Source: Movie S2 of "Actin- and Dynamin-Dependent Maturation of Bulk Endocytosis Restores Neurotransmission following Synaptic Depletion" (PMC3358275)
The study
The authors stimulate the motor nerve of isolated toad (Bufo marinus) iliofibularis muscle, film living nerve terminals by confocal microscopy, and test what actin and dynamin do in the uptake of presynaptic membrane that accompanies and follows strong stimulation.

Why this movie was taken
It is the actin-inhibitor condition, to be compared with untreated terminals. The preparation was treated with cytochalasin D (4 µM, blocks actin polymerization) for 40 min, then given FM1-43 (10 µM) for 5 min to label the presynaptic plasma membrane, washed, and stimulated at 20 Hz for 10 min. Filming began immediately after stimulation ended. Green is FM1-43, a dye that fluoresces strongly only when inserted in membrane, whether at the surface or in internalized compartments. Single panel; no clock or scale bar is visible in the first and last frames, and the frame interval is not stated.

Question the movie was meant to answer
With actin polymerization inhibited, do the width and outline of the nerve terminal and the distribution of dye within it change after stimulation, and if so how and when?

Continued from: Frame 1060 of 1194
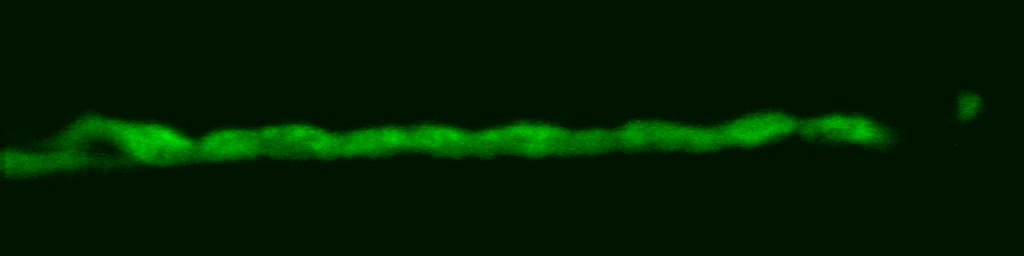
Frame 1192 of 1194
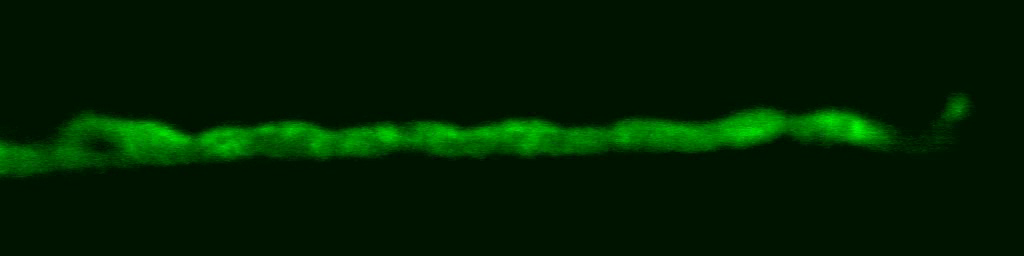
The terminal ends with FM1-43 patches that persist inside its varicosities, so some labelled membrane may have collected internally although actin polymerization was blocked. Through this interval the patches strengthen and multiply in the proximal half of the chain, at fixed places relative to the constrictions, reaching about 20-30% above the label around them; one is clear only from about frame 1121. They are too small and faint to identify as endosomes, vesicle clusters or locally thicker membrane. A slow depth drift is not excluded, since the whole chain also brightens relative to its basal swelling.

The chain does not narrow; it becomes about 6% broader, recovering part of the width lost early on. Mild late swelling or the same depth drift would explain this, and the brighter label may add to it. Retrieval of surplus surface should have done the opposite.

The thread joining the distal bouton to the round profile beyond it shows again near the end, as in earlier deep sections, so it is a thin, sloping neck and not new growth. The distal bouton's tip brightens steadily even while the thread is hardly visible, so depth changes of that kind do not fully explain it. The dark space at the chain's base is a closed, round gap again, as at earlier depths. The varicosities keep their order and spacing, without a surface rim or any large internal compartment.

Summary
During 20 Hz stimulation, a motor terminal adds vesicle membrane to its surface faster than it can retrieve it. In frog terminals, prolonged intense stimulation leaves internal cisternae and full recovery takes 15-60 min, probably partly through bulk uptake (PMC6031744), for which actin is often proposed to supply force or scaffolding. Here cytochalasin D blocked filament growth.

The frame interval is unknown, so times are frame numbers. The varicosities, basal constriction, distal bouton and the round profile beyond it kept their order and spacing from frame 1 to 1192. Early brightening and fading followed depth, and brief distortions near frames 83 and 351-357 were motion during scanning. The chain slimmed modestly, by about 15% between frames 97 and 187, partly during an abrupt dimming of the whole field. It then held its width to about frame 1060 and broadened by about 6% by the end. Small FM1-43 patches gained contrast from about frame 810-910 and persisted at fixed places to the end, 20-30% above the surrounding label. The round profile was one fixed structure seen from frame 63 onward, probably joined by a thin neck.

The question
With actin polymerization inhibited, this terminal showed neither marked swelling nor large internal compartments. Its changes were a modest early slimming, a slight late broadening and faint late patches; slow depth drift could account for part of each. In the untreated movie of the same study, the terminal behaves very differently. After stimulation ends its distal branch widens by roughly 40%, dye leaves a diffuse pattern for a surface rim and dense internal patches, and the branch then narrows close to its starting width. If that movie's first 72 frames span the last 4 min of stimulation, as its legend implies, the peak comes about 3 min after stimulation and the narrowing by about 6 min. None of that sequence is seen on this scale with cytochalasin D, which fits a need for actin in the post-stimulus reshaping and bulk uptake. The comparison is one terminal each, the untreated one was loaded with dye by stimulation, and this recording's duration is unknown, so the drug's effect is supported but not proved. Whether this terminal swelled during the train, and whether small vesicles took up dye, is unresolved.

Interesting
1. Lasting patches appear late and strengthen to the end. Dye may collect in vesicle clusters or small endosomes through a slow route that needs little new actin, or depth drift may expose uneven membrane. Persistence is fairly certain, internalization low confidence. Test: z-stacks, surface-dye removal with a quencher or Advasep-7, and electron microscopy with photoconverted FM1-43.

2. The varicosities bulge mainly on one side, opposite a smoother edge, and keep their positions throughout. Microtubules, neurofilaments, stable actin, Schwann cells or the muscle surface may hold this shape. The persistence is fairly certain, the cause a guess. Test: label Schwann cells and acetylcholine receptors, then depolymerize microtubules or existing actin.

3. The untreated terminal swells after the nerve stops firing, which surplus vesicle membrane alone does not explain, and this treated one does not. Actin filaments may shape that delayed remodelling as well as pull in membrane, or cytochalasin D may have reduced release during the train (low confidence). Test: record transmitter release with the drug, and image width before, during and after stimulation.

